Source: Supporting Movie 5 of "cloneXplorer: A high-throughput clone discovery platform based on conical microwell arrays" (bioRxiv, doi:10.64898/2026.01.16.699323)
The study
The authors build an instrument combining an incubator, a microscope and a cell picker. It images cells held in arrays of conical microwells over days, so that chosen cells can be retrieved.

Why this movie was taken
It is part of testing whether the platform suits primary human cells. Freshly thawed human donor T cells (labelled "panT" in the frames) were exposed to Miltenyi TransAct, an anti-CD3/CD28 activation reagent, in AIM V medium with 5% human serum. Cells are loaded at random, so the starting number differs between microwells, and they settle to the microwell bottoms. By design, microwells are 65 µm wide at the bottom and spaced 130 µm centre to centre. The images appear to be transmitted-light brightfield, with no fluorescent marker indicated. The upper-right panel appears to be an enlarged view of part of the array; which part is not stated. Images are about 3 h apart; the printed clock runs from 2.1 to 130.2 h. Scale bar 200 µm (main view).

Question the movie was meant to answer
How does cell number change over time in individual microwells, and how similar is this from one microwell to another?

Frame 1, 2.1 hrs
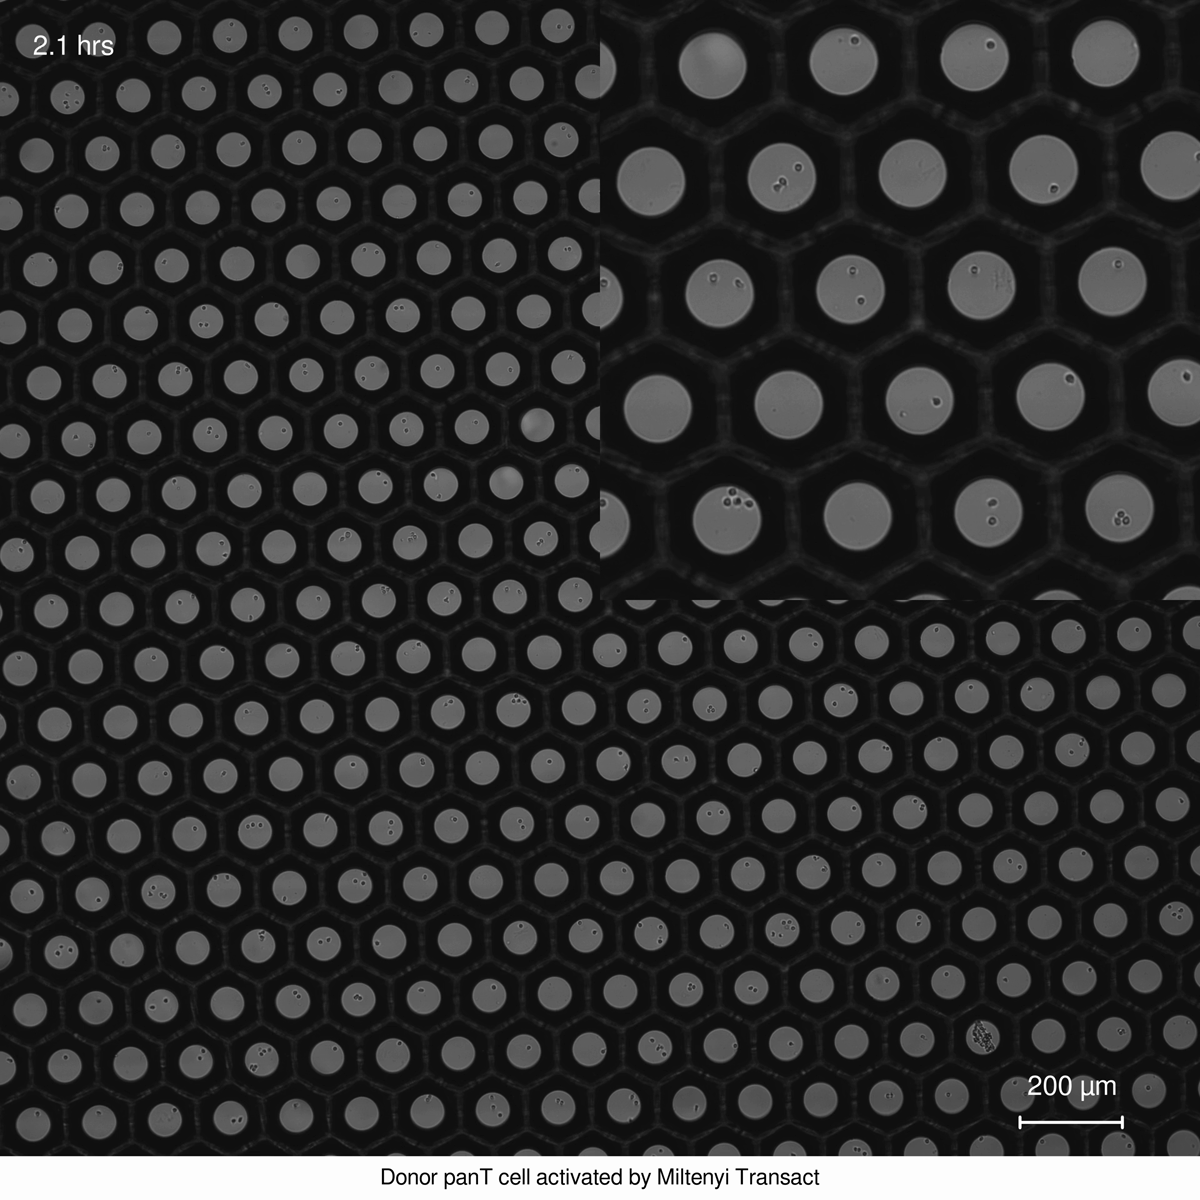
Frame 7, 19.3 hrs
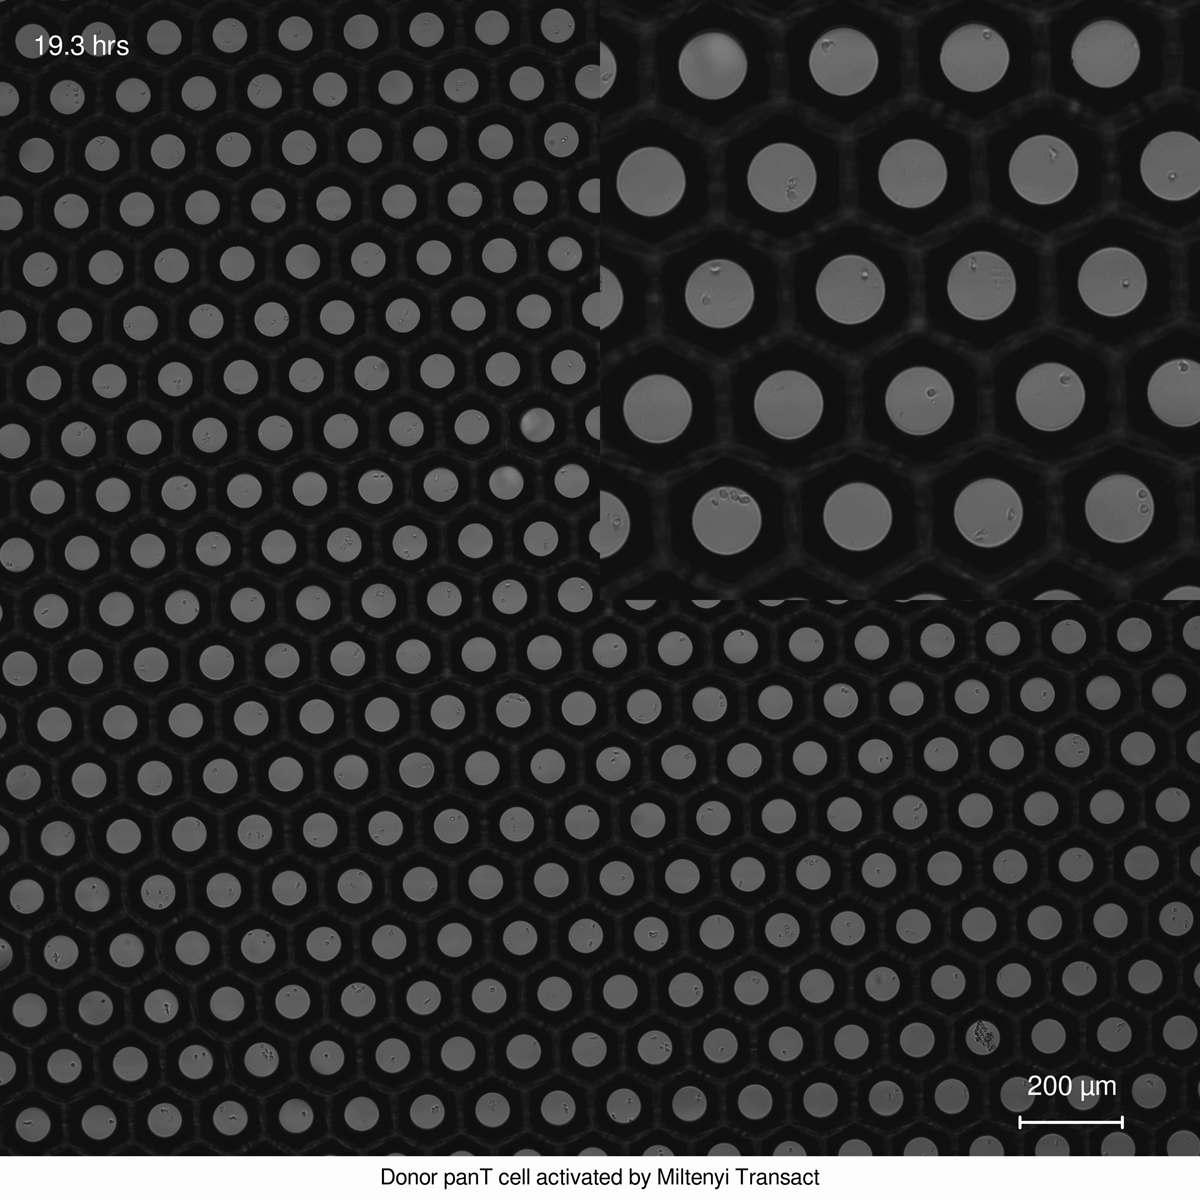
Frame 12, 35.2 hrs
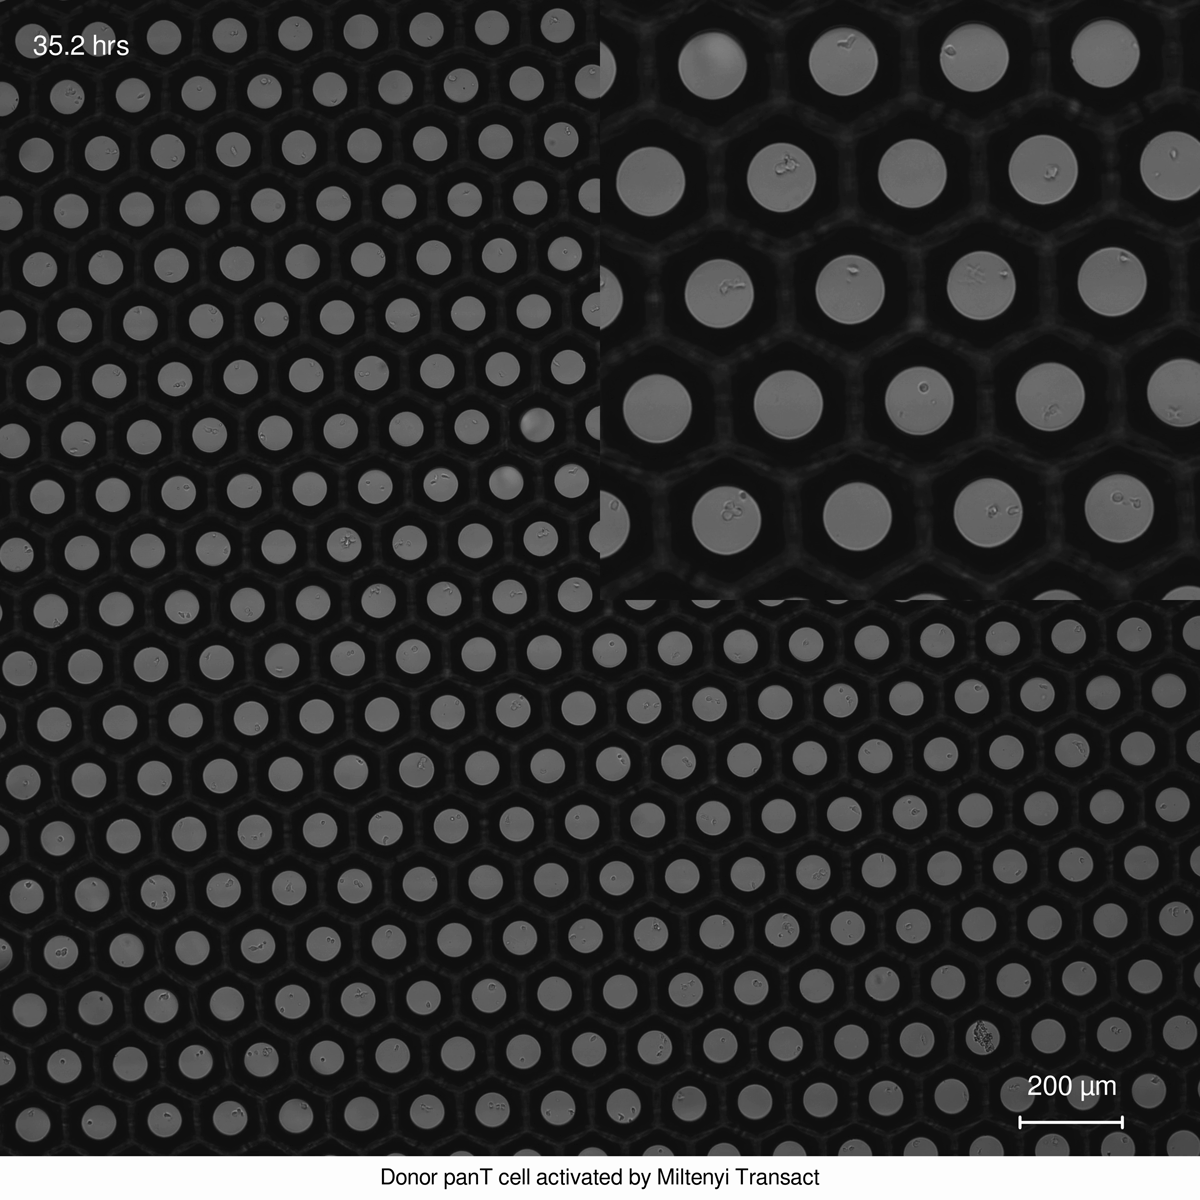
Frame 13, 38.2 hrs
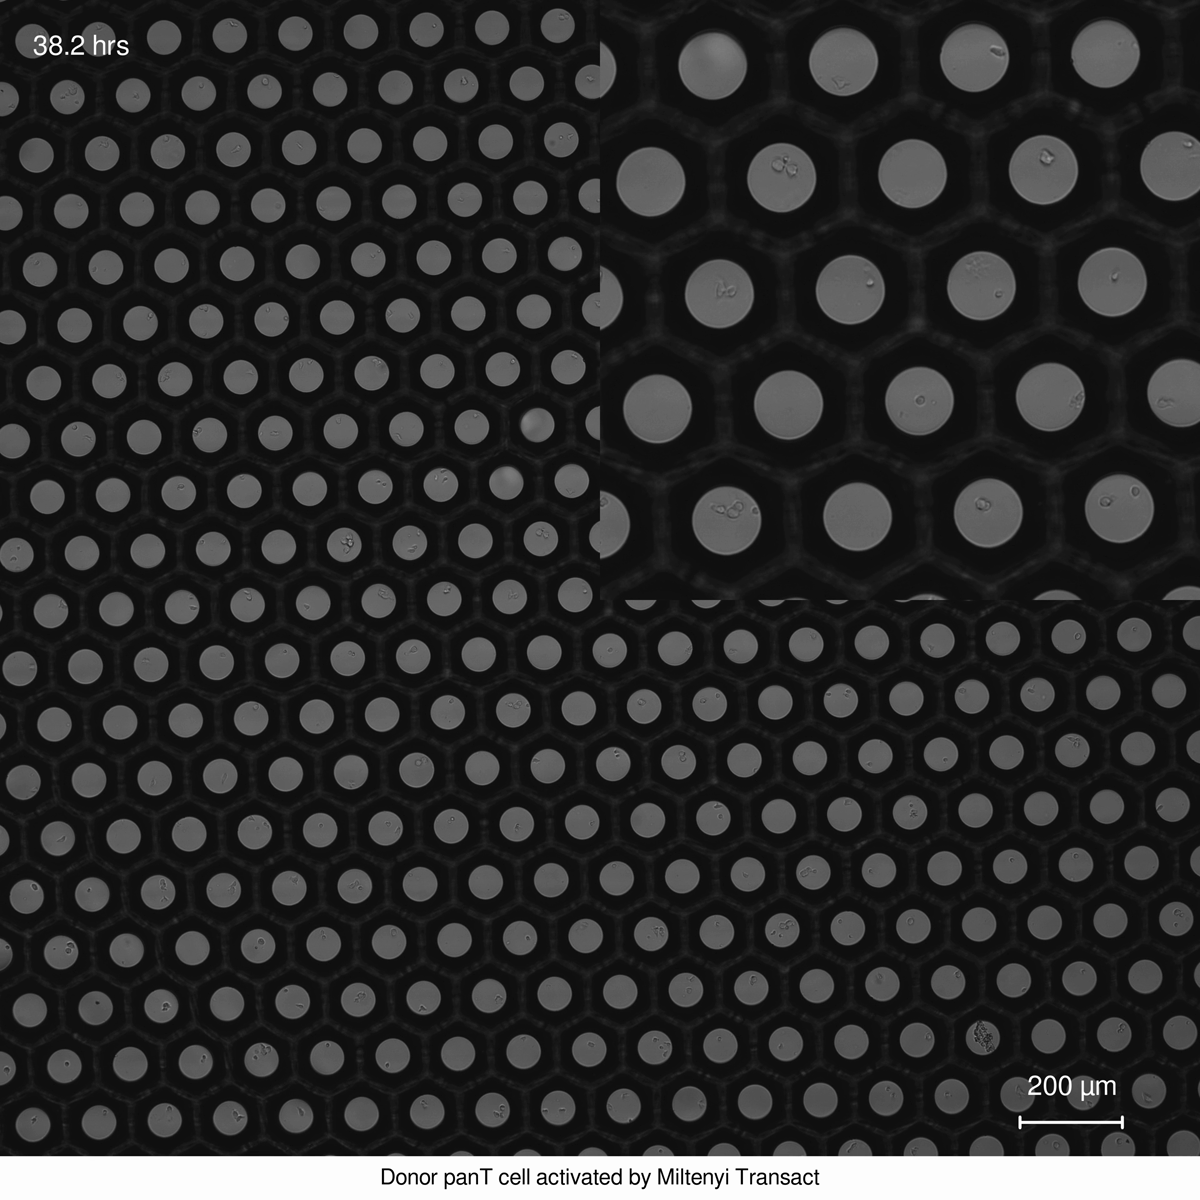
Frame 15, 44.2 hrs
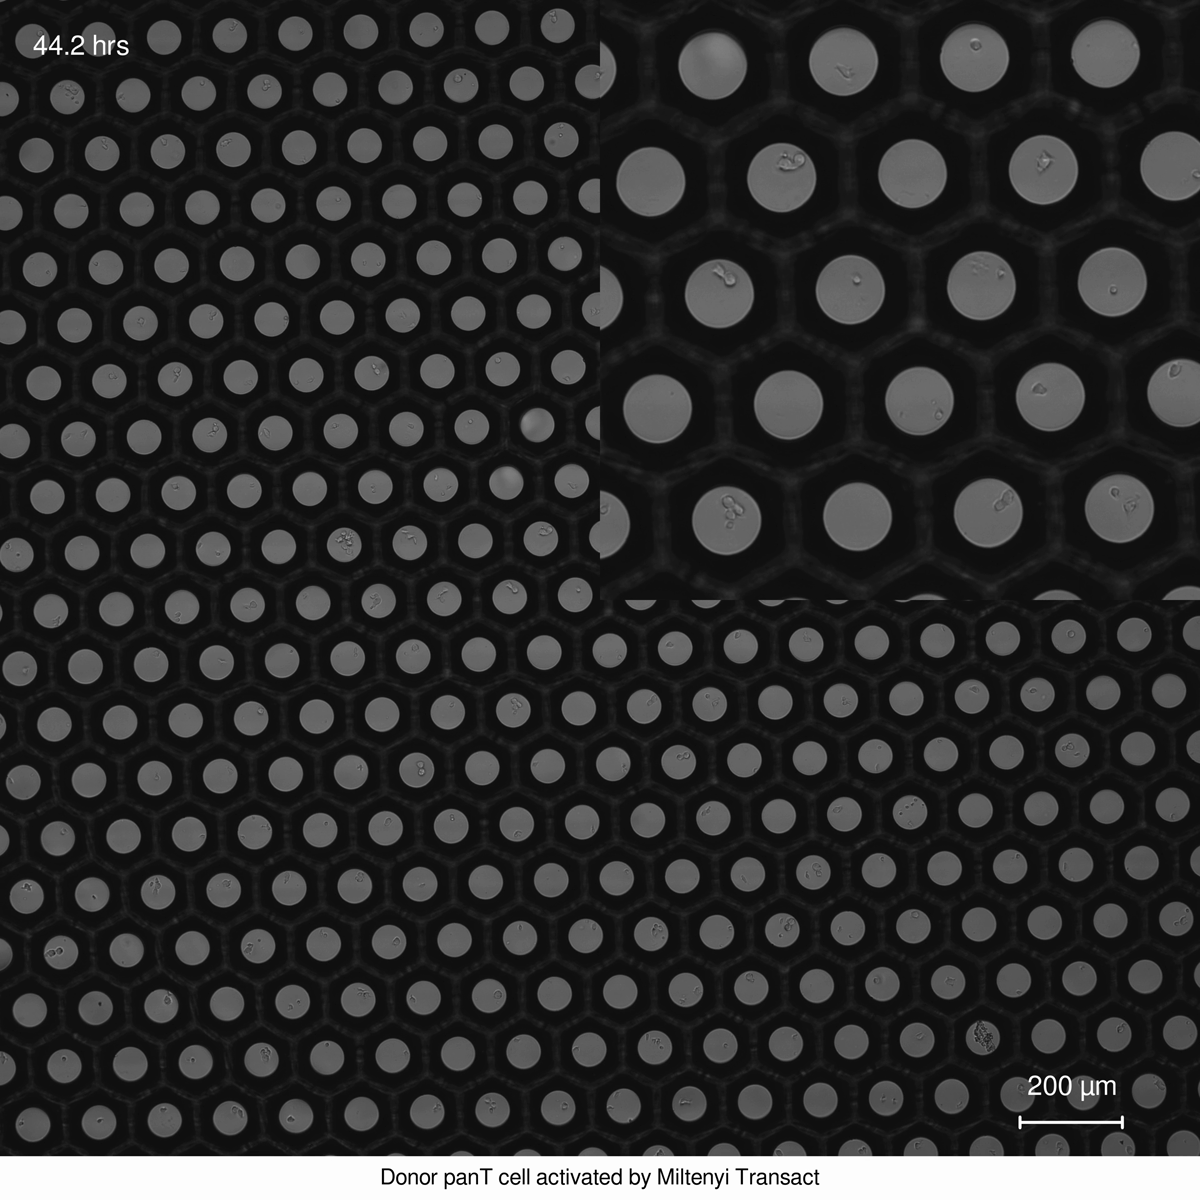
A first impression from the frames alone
Founders may help each other respond, but an independent-founder null must be beaten first. In the scored wells, about 18% of those starting with roughly one cell's coverage fill, against about 60-70% of those starting with several. If each founder succeeded independently at 18%, wells with 2, 3, 4 and 5 founders would succeed at about 33, 45, 55 and 63%. So the gap is unexplained if 'several' mostly means two or three cells, and ordinary if it means four to six. A real excess would point to quorum-like cooperation, probably through shared IL-2 or contact costimulation inside a confined well. There are two confounders. More founders also give a head start in filling, and some starting objects are debris or dying cells, which would lower the apparent success of one-cell wells.

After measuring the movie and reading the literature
No sign that T cells sharing wells cooperate
In one movie, wells starting with two or more human T cells expanded more often than wells starting with one (50 of 74 against 30 of 82), but no more often than expected if each cell acts alone, although a small benefit of company cannot be excluded.

First, what could not be tested: the movie has no IL-2 blockade or conditioned medium, and I did not track each founder to its first division. Cause is therefore open. What can be tested is whether founders succeed more often together than chance predicts.

When human T cells receive anti-CD3/CD28, only some divide. The first reader saw wells with several starting cells fill more often than wells with one. That is real. I counted founders in the first frame before looking at outcomes: 82 wells held one, 46 two, 20 three and 8 four to seven. An automatic counter agreed in over 90% of wells. None of 80 empty wells became occupied.

By 130 h, 30 of 82 single-founder wells were more than half covered, against 27 of 46, 16 of 20 and 7 of 8 wells with two, three and more. If each founder acts alone, 67% of multi-founder wells should succeed; 50 of 74 (68%) did.

I then ran the reader's proposed check. Founders were recounted at 22-35 h and dividing clones scored by eye by 71 h, both in shuffled order. Success was 26 of 81, 29 of 49, 10 of 14 and 10 of 11 for one, two, three and more living founders. Multi-founder wells reached 66%, with 61% expected; the exponent, which is 1 for independence, was 1.20 (0.75 to 1.65).

Some measurements pointed the other way. Covered area at intermediate times favoured cooperation, sometimes strongly (exponents 1.6 to 2.5), and early onset of growth was borderline (p = 0.056). Area, however, mixes the chance of responding with a head start: two families fill a well sooner than one. Adding the areas of randomly drawn single-founder wells reproduced all eight area endpoints tested, with either founder count and without ambiguous wells. This shows cooperation is not needed; it does not prove it absent.

A twofold benefit would have been found about four times in five, but a 1.5-fold benefit usually missed. The Dynabead movie showed no cooperation but is weak, because beads hide cells. A one-threshold neighbour effect was discarded.

The paper plots responding single cells only, about 38% in one donor (Fig. 2d), similar to 37% here. Published collective effects in T-cell microwells concern about thirty cells and memory differentiation. For this one field, with one to seven founders, the data fit an ordinary independent-founder response. The reader was right to demand the null, and these data do not beat it.

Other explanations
1. Help of twofold or more per founder, through IL-2 or contact: about 3%. For: the raw area thresholds above. Against: clone scoring, final thresholds and additive null; such an effect would be detected about 81% of the time.
2. Mild help, below about 1.5-fold, or slightly faster filling: about 15%. Most living-founder point estimates lie above 1 (1.10-1.50 at 130 h), none significant at 130 h; power against 1.5-fold is only about 38%. Not excluded.
3. Debris or dying founders: if spread at random they cannot alone mimic cooperation (inference). Removing ambiguous wells gives gamma 1.27 [0.75-1.80], p = 0.32 at >50%.
4. Competition: mean area in multi-founder wells falls below the simple sum, significantly at early frames (frame 12, two founders: 0.141 against 0.184 [0.169-0.198]). Overlap of touching cells and thresholded halos is the simplest reading; not tested separately.
5. A soluble factor shared across the array: cannot be tested here.

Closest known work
Nearest opened: PMC9368058 (review), describing Polonsky 2018 (Science, not opened): in microwells, memory-precursor differentiation of mouse OT-II CD4 T cells was optimal at 30 or more cells per well, with IL-2 and IL-6. Same: microwells, live imaging, local cell number. Differs: differentiation, mouse, far more cells. What is left as new is only a null result for 1-7 human pan-T founders per well.
PMC5225448 (opened): NK cells in contact show more IL-2 signalling than isolated ones. Differs: NK cells, added IL-2, signalling and Ki-67.
PMC3980879 (abstract only): T-cell populations scale collective IL-2 output to antigen input.
Source preprint (opened by DOI; version 1 is PMC12871585, seen only in search): single-founder success only.
Single-hit analysis is standard limiting-dilution logic (established knowledge).

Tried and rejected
Raw intermediate area thresholds as proof of cooperation: significant alone, but reproduced by adding single-founder areas. Neighbour effect at >50% coverage, with expanding singles having FEWER expanding neighbours (0.23 against 0.39, p = 0.0015; p = 0.0035 on re-test; pairwise joins p = 0.021): not significant for adjacent wells at 15, 25, 80 or 95% and reversed in the next ring, so treated as chance. Clustered loading: Moran index 0.02. Late loss of coverage: one well. Not done: tracking each founder to its exact first division (3 h frames, moving cells); IL-2 addition or blocking and conditioned medium cannot be tested from the movie. Clone scoring by eye agreed with final coverage >25% in 79% of wells, so it is noisy; both scorings were mine.

